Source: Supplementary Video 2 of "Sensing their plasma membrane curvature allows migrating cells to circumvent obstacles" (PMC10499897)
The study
The authors use HL-60 cells differentiated into migratory, neutrophil-like cells (dHL-60) to ask how the shape of the plasma membrane, and BAR domain proteins that bind it, relate to the actin-driven front of the cell and to how cells migrate. Snx33 is one such BAR domain protein.

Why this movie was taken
It is part of the description of where Snx33 sits in a live migrating cell. Green is eGFP-tagged Snx33; magenta is a plasma membrane marker (mCherry-CAAX). No knockout or drug is mentioned for this movie. Cells for imaging were generally plated on fibronectin-coated glass and stimulated with 10 nM fMLP, a chemoattractant. Imaging is lattice light sheet, shown as one two-colour panel; whether it is a single plane or a projection is not stated. There are 21 frames; the printed clock runs from 0 to 20 s, about 1 s per frame. The scale bar printed in the frames is 5 µm (the legend says 10 µm).

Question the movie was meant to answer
Where is Snx33 found relative to the plasma membrane as the cell moves and changes shape, and does this change over time?

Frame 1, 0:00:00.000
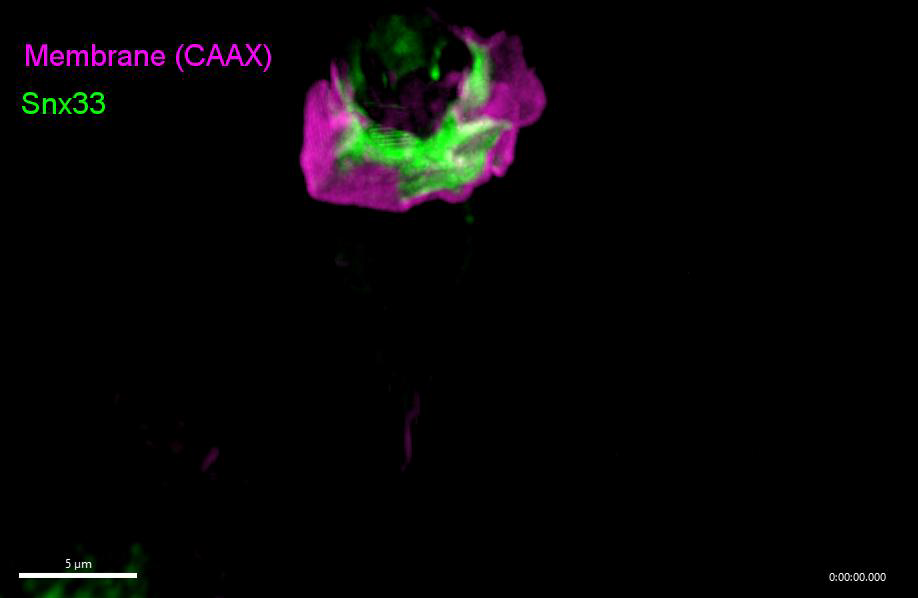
This is a neutrophil-like dHL-60 cell, a fast crawler that pushes out thin membrane sheets by polymerising branched actin against the plasma membrane, while its rear contracts and detaches. CAAX anchors mCherry in the membrane through a lipid tail, so it reports membrane wherever it lies. Snx33 carries a PX-BAR module that binds lipids and typically favours curved membrane, plus an SH3 domain; related sorting nexins link membrane to WASP-family actin regulators and dynamin. The movie asks whether Snx33 simply follows the membrane or selects part of it, and whether that choice shifts as the cell changes shape.

The cell is already spread into broad, lamellipodium-like sheets with folds or ruffles around a dim central body. Snx33 is not spread evenly over this membrane: it forms a band around the body and at the base of the sheets, while the outer rim and the flattest lobes carry CAAX with little Snx33. In one part of the broad sheet it reaches nearly to the edge, so its exclusion is uneven. The dim centre may lie partly outside the imaged volume. Thin membrane strands away from the cell could be retraction fibres, but one frame cannot establish its direction of travel.

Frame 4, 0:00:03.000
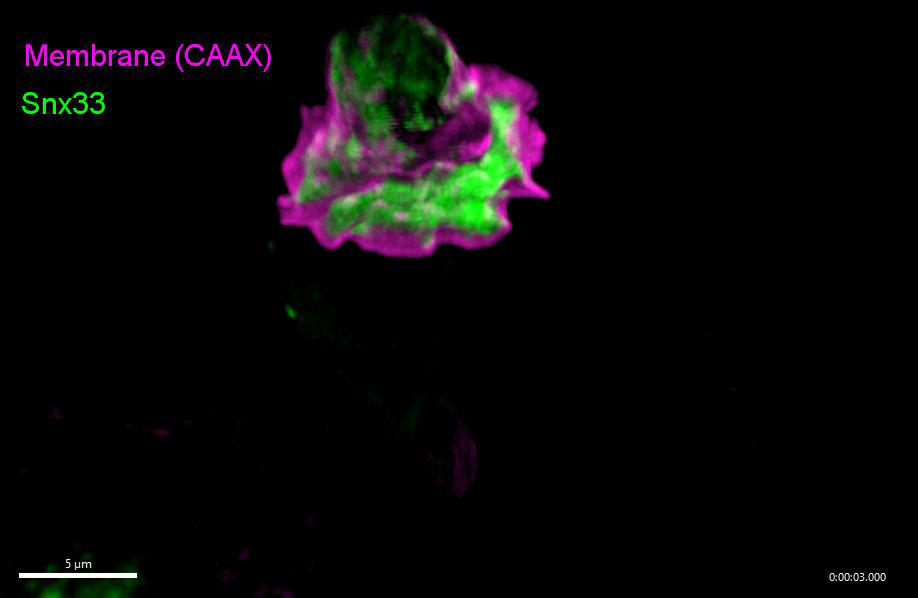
The cell is crawling toward its broad sheet. The front advances about 2 µm in 3 s by the printed scale bar, probably driven by branched actin polymerising against the membrane, while the rounded body stays behind. The edge also changes from fairly smooth to scalloped, with a pointed projection at one flank, so neighbouring stretches of the front are probably pushing unevenly.

Snx33 moves forward with the sheet but stops short of its edge. The front lobe that held almost only CAAX at the start gains Snx33 patches within a second or two, leaving a thinner Snx33-poor rim around most of the front, so its exclusion is not tied to a fixed region. Nor is it confined to membrane being pushed out: a lobe on one flank shrinks within the first second, yet what remains stays almost free of Snx33. Snx33 may bind as membrane behind the tip becomes ruffled or curved; alternatively, the thicker sheet there may simply hold more cytosolic Snx33.

The faint strands lie ahead of this front, so they are unlikely to be this cell's retraction fibres.

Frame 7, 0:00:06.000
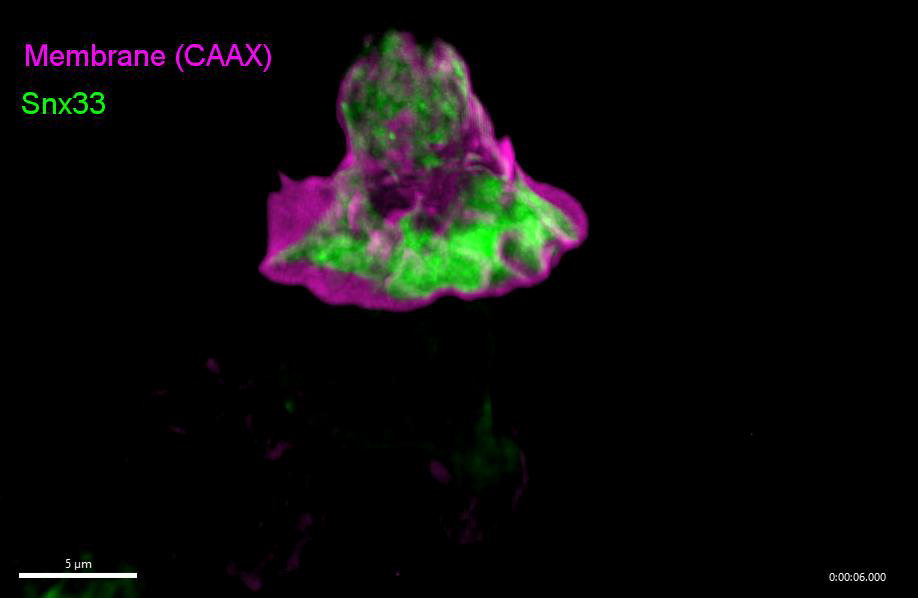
The cell is strengthening one broad leading edge. Its front advances another 2 µm or so while the far end of the body moves less than 1 µm, and the sheet widens from about 11.5 to 14 µm. The scallops and flank spike give way to a smoother edge with rounded lobes, so actin pushing has probably become more even along the front.

Snx33 keeps up with the sheet but still avoids much of its margin. One flank expands as a smooth, flat lobe carrying almost only CAAX, and a narrower Snx33-poor lobe rounds out on the opposite flank. Snx33 ends abruptly at these lobes, often along CAAX-rich lines that are probably folds or ridges. A small Snx33-poor pocket also appears just inside the edge, where a CAAX-rich ridge closes across a Snx33-poor scallop that lay at the margin a second earlier. The pocket is therefore probably a piece of the margin cut off by folding, rather than Snx33 clearing from the middle of the sheet. The sharp borders fit binding to folded rather than flat membrane, but Snx33 also fills broad areas between the ridges, so greater thickness and more cytosolic protein remain possible.

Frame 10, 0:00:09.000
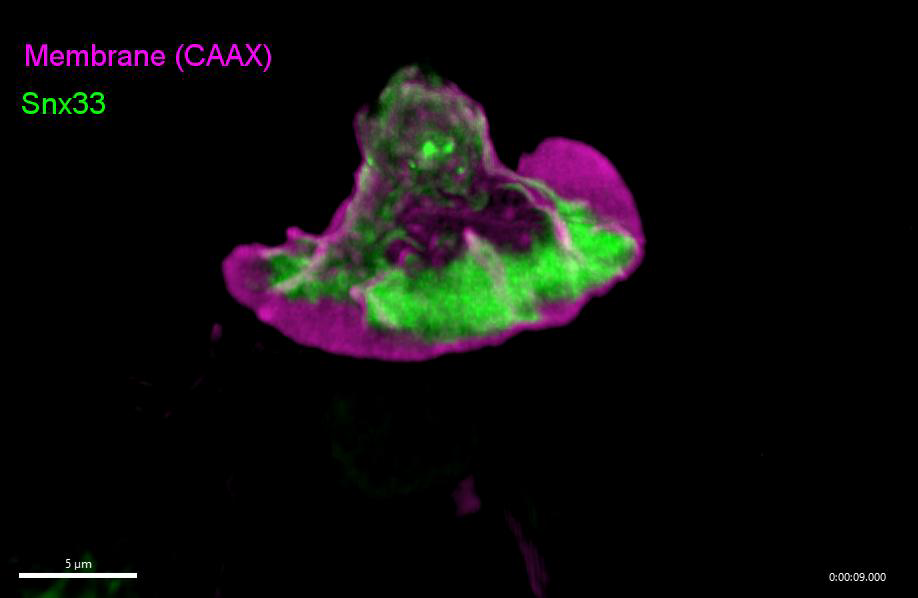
The cell is spreading sideways as it advances: the sheet widens from about 14 to 18 µm while its front gains another 2 µm, and the body's far end now follows by about 1.5 µm, probably through contraction or release of the rear. Its flanks behave oppositely. One Snx33-poor lobe balloons outward and back along the body; the other collapses into CAAX-rich folds, and a small new lobe rounds out near that tip. Actin pushing has probably shifted between the flanks.

Snx33 stays out of the expanding lobe and lags behind part of the front, where the CAAX-only margin widens. The membrane-ringed pocket closes, and the tangled ridges give way to a few long ones crossing a nearly continuous Snx33 band. Snx33 is just as strong between ridges, which weakens the idea that visible folds alone recruit it. CAAX is weak there, as expected if thicker cytoplasm contributes to Snx33 signal, though finer curvature remains possible.

Bright Snx33 puncta also appear in the body, possibly endocytic structures or aggregates.

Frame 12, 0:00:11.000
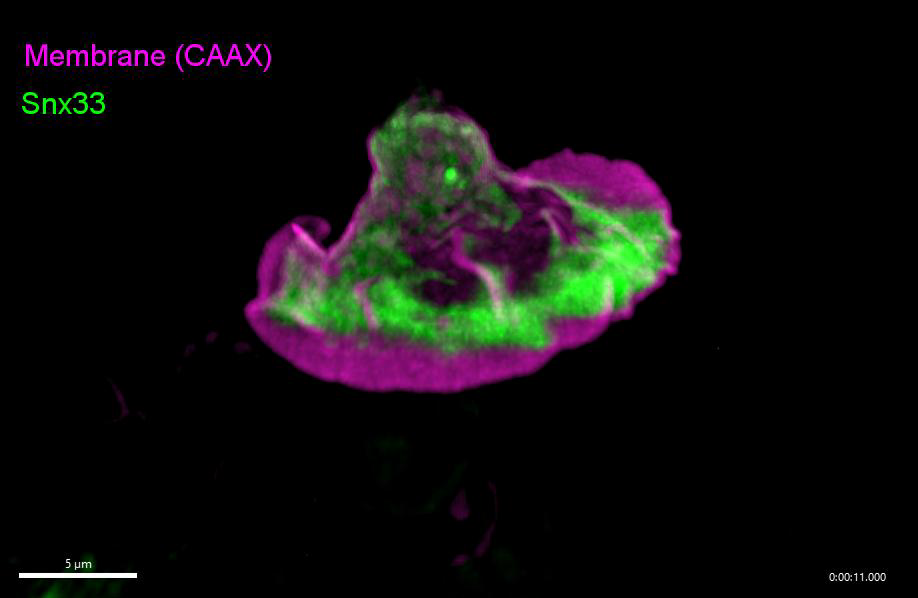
The cell now travels as a unit: front and far end of the body each move a little over 1 µm in 2 s, while the sheet stays about 18 µm wide. Sideways spreading has given way to a shift toward one flank. The opposite lobe, which had rounded out, curls into a hooked CAAX-rich fold and gains some Snx33, probably because its protrusion lost support and buckled.

Snx33 lags behind the smoothly advancing central front, so its CAAX-only margin roughly doubles to nearly 2 µm. The band behind it narrows as the dim centre extends forward. On the ballooned flank, the lobe stops growing back along the body and its edge crinkles. Beside it, Snx33 stays within about 0.5 µm of a margin that still moves outward at roughly 0.7 µm/s, as fast as the central front. Speed of protrusion alone therefore does not decide how far Snx33 is left behind; local flatness or thickness of the sheet may matter more.

The body puncta dwindle to one bright spot, by dispersal or by leaving the imaged volume.

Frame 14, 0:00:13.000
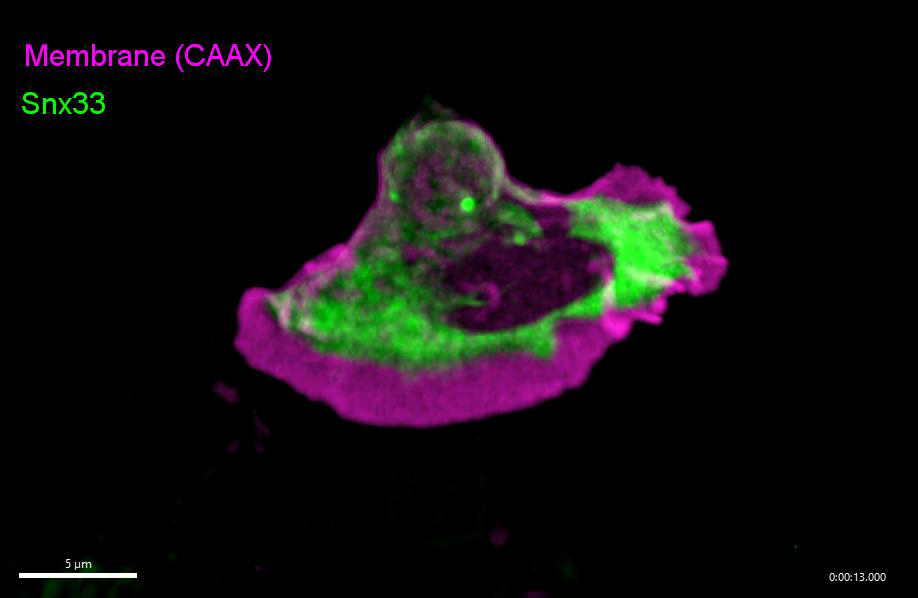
The cell pushes forward and sideways at once: its smooth central front gains about 1.5 µm in 2 s, the tip of one flank moves out by about 2 µm, and the rounded body follows more slowly. Snx33 lags unevenly. Toward that flank it nearly stalls behind the advancing front, so its CAAX-only margin grows from about 1–1.5 to nearly 3 µm; toward the opposite flank it keeps up better and the margin stays near 2.5 µm. The front can therefore move on without Snx33 moving with it.

The flanks remodel. The hooked fold withdraws into the cell margin, and a flat Snx33-poor lobe extends beside it. The opposite, ballooned lobe shrinks and turns jagged as Snx33 fills the sheet beside it; short CAAX-only protrusions then push beyond that Snx33 and form the advancing flank tip, probably from uneven, local actin assembly.

The dim centre becomes a smooth oval, about 7 by 4 µm, as the ridges crossing it fade to a small curl. Both markers are weak there, which may mean the imaged plane cuts through the nucleus or another interior region. Snx33 packed around it would fit cytosolic protein as well as membrane binding. The bright punctum moves forward with the body.

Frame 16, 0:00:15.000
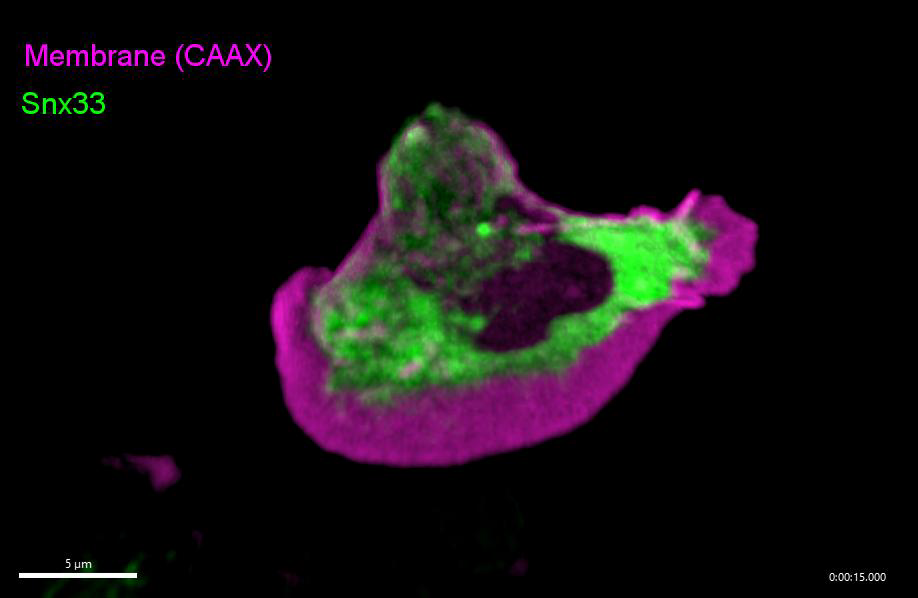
The cell pushes on two sides: the front gains about 1.7 µm in 2 s, and a side protrusion carries one flank's tip out by another 1.3 µm, while the opposite flank draws in by about 1.5 µm. The far end of the body barely moves, so protrusion again outpaces the rear.

The ragged stretch beside the protruding flank smooths into the main front, and that flank's short protrusions resolve into one flat lobe with folds at its base, probably as actin pushing becomes more even. Snx33 advances only about 1 µm, widening its CAAX-only margin to about 3.3 µm, and stops at the lobe's folded base. Yet the withdrawing flank also keeps a smooth Snx33-poor rim, so exclusion cannot depend only on fast advance or new membrane. Flatness or thinness fits both places; leading sheets of HL-60 cells are only about 0.4–0.8 µm thick (PMC5614560).

The dim oval loses its curl and becomes indented. A deformable, lobed nucleus is plausible, though there is no nuclear marker.

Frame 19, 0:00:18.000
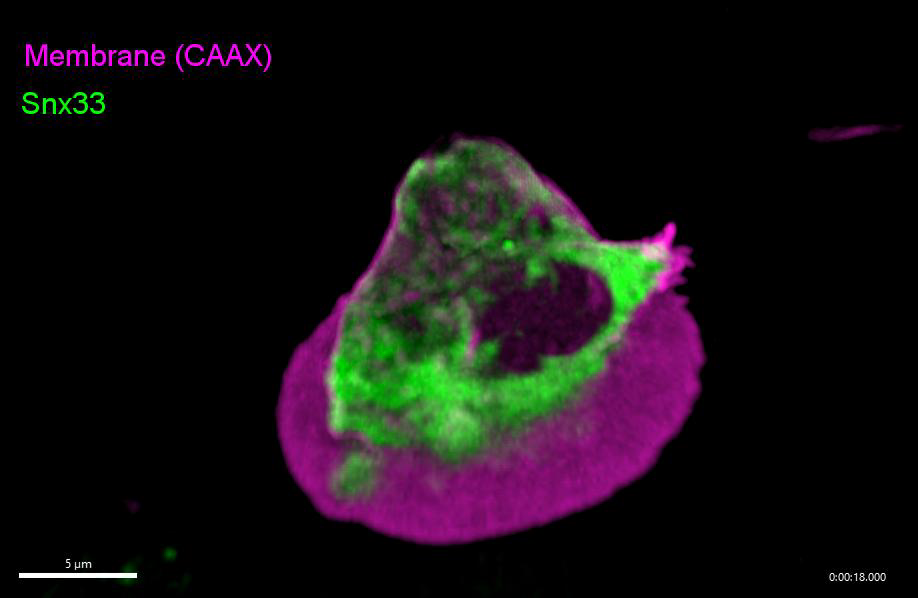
The cell merges its protrusion into one broad, smooth fan. The front advances about 3.3 µm in 3 s while the body's far end follows by about 1.3 µm. The fan also spreads sideways beneath the flank lobe, which collapses by nearly 3 µm into CAAX-rich spikes. That lobe was therefore a short-lived side protrusion. Competition for actin regulators or membrane could explain the switch, but neither is shown.

Snx33 lags most where the fan expands sideways, and its CAAX-only margin there grows from about 2.5 to more than 4 µm. A small CAAX-rich fold appears near the front at 17 s and already carries Snx33, several times more than the sheet around it. A second later an isolated Snx33 patch, about 2 µm wide, occupies almost the same place, while CAAX there has dropped below that of the nearby sheet. Local ruffling could recruit Snx33, but the loss of CAAX fits a section that now passes through thicker cytoplasm; either way, exclusion can be broken locally. The collapsing spikes stay largely Snx33-poor, so folding alone is not enough.

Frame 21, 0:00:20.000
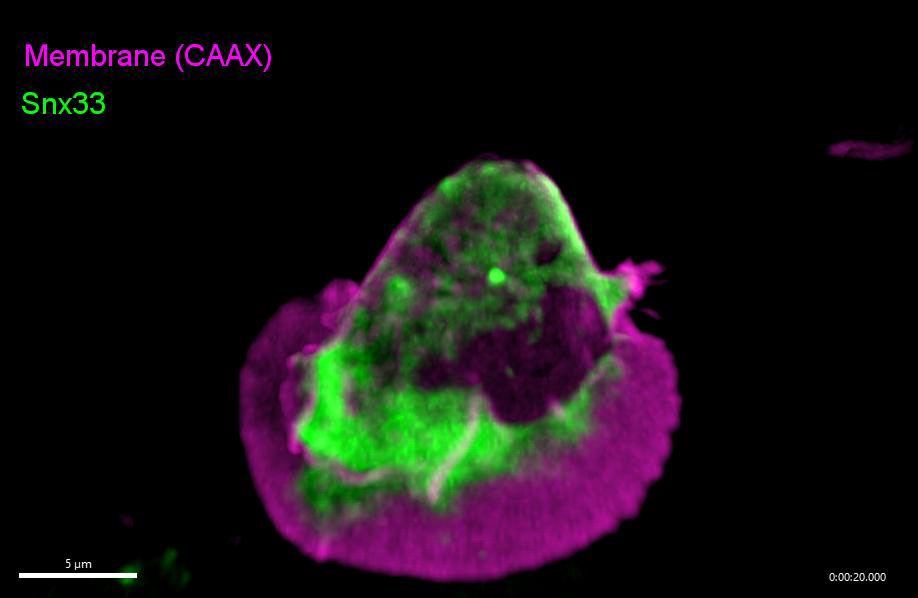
The cell keeps advancing behind one broad fan while shifting it sideways. The front gains about 1.6 µm in 2 s and the rear about 0.9 µm; the flank away from the spikes expands by about 1.6 µm, while the spiked flank retracts. The fan's edge on the retracting side becomes scalloped, probably because actin pushing there is less even.

Snx33 keeps pace at the centre, so its CAAX-only margin stays near 3.5 µm. The isolated Snx33 patch joins the main band within a second, making it an early local fill-in rather than a lasting separate domain. A long CAAX-rich ridge sharpens across the band, yet Snx33 is no stronger along it than beside it, so visible folding still does not explain the pattern.

The dim interior, plausibly the nucleus, pushes forward about 2 µm and grows a side lobe as the Snx33 layer ahead of it thins. That suits displaced cytoplasm. Throughout, Snx33 stays largely out of the flat leading sheet, with a boundary that shifts as the cell remodels; the movie cannot separate curvature sensing from thickness.

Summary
A migrating dHL-60 cell probably pushes its front by actin polymerisation and brings the body along by contraction and detachment; neither is labelled here. The front advanced about 16 µm in 20 s by the printed bar and clock, more than twice the speed of the fastest stretch of a wild-type cell in another movie of this study, so absolute speeds need caution. From 6 to 20 s the far end of the body moved roughly half as far as the front, so the cell lengthened.

The cell began with uneven, folded lobes (0–3 s), then widened into a broad sheet (6–11 s). Its flanks traded places: one lobe hooked and withdrew (11–13 s), while the other became a side protrusion (13–15 s) that collapsed into spikes as one fan took over (18–20 s).

Snx33 followed the cell as a band behind the front. Its CAAX-only margin at the centre widened from about 1 µm at 9 s to more than 3 µm at 15 s, then held near 3.5 µm, while Snx33 filled in locally behind the edge.

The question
Snx33 occupies only part of the CAAX-marked cell: it concentrates behind the leading sheet and around the dim interior, and is largely absent from the flat outer sheet. This changes over time. The boundary moves forward, an early lobe gains Snx33 (0–3 s), and the margin widens (9–15 s at the centre, to 18 s where the fan spreads sideways). A marginal pocket is cut off and fills (6–7 s), and a patch appears and joins the band (18–19 s).

The movie clearly answers where Snx33 is, but only partly why. Shrinking or withdrawing areas can stay Snx33-poor (0–3, 15 s), a fast-moving flank can carry Snx33 nearly to its edge (11 s), and Snx33 is no stronger along visible ridges than beside them. CAAX is about half as strong in the band as in the flat sheet, as expected if an optical section meets both membranes of a thin sheet but mainly cytoplasm in thicker regions. Tagged SNX33 was cytosolic in one other cell type, though overexpression may have hidden binding (PMC2966440). Without a cytosolic or thickness reference, or a known imaging plane, membrane recruitment cannot be separated from cytoplasmic volume.

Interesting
1. The cell nearly doubles its visible area from 6 to 15 s as crowded ridges give way to a smoother sheet. Folds may supply membrane for spreading, but the ridges thin out mostly because the cell grows around them: their share of the interior falls about threefold, their total area only by about a quarter. Confidence is low. Full-volume surface measurements with a membrane tension probe would test this.

2. Snx33 breaks its exclusion locally: a small CAAX-rich fold already carries Snx33 at 17 s, widens into an isolated patch with weakened CAAX at 18 s, then joins the band. Folding may start recruitment, or local thickening may admit cytosol; the weakened CAAX favours thickening without proving it. Faster imaging with a free cytosolic fluorophore and a lipid-binding Snx33 mutant would distinguish them.

3. The dim, indented interior moves up close behind the Snx33 band (15–20 s), while a bright Snx33 punctum travels behind it. This could be a forward-placed nucleus, the usual arrangement in amoeboid leukocytes, with centrosome and organelles behind (PMC12307229). The nuclear identity is plausible; an endosome, centrosomal cluster or aggregate is a guess for the punctum. DNA, centrosome and endosome markers would test both.

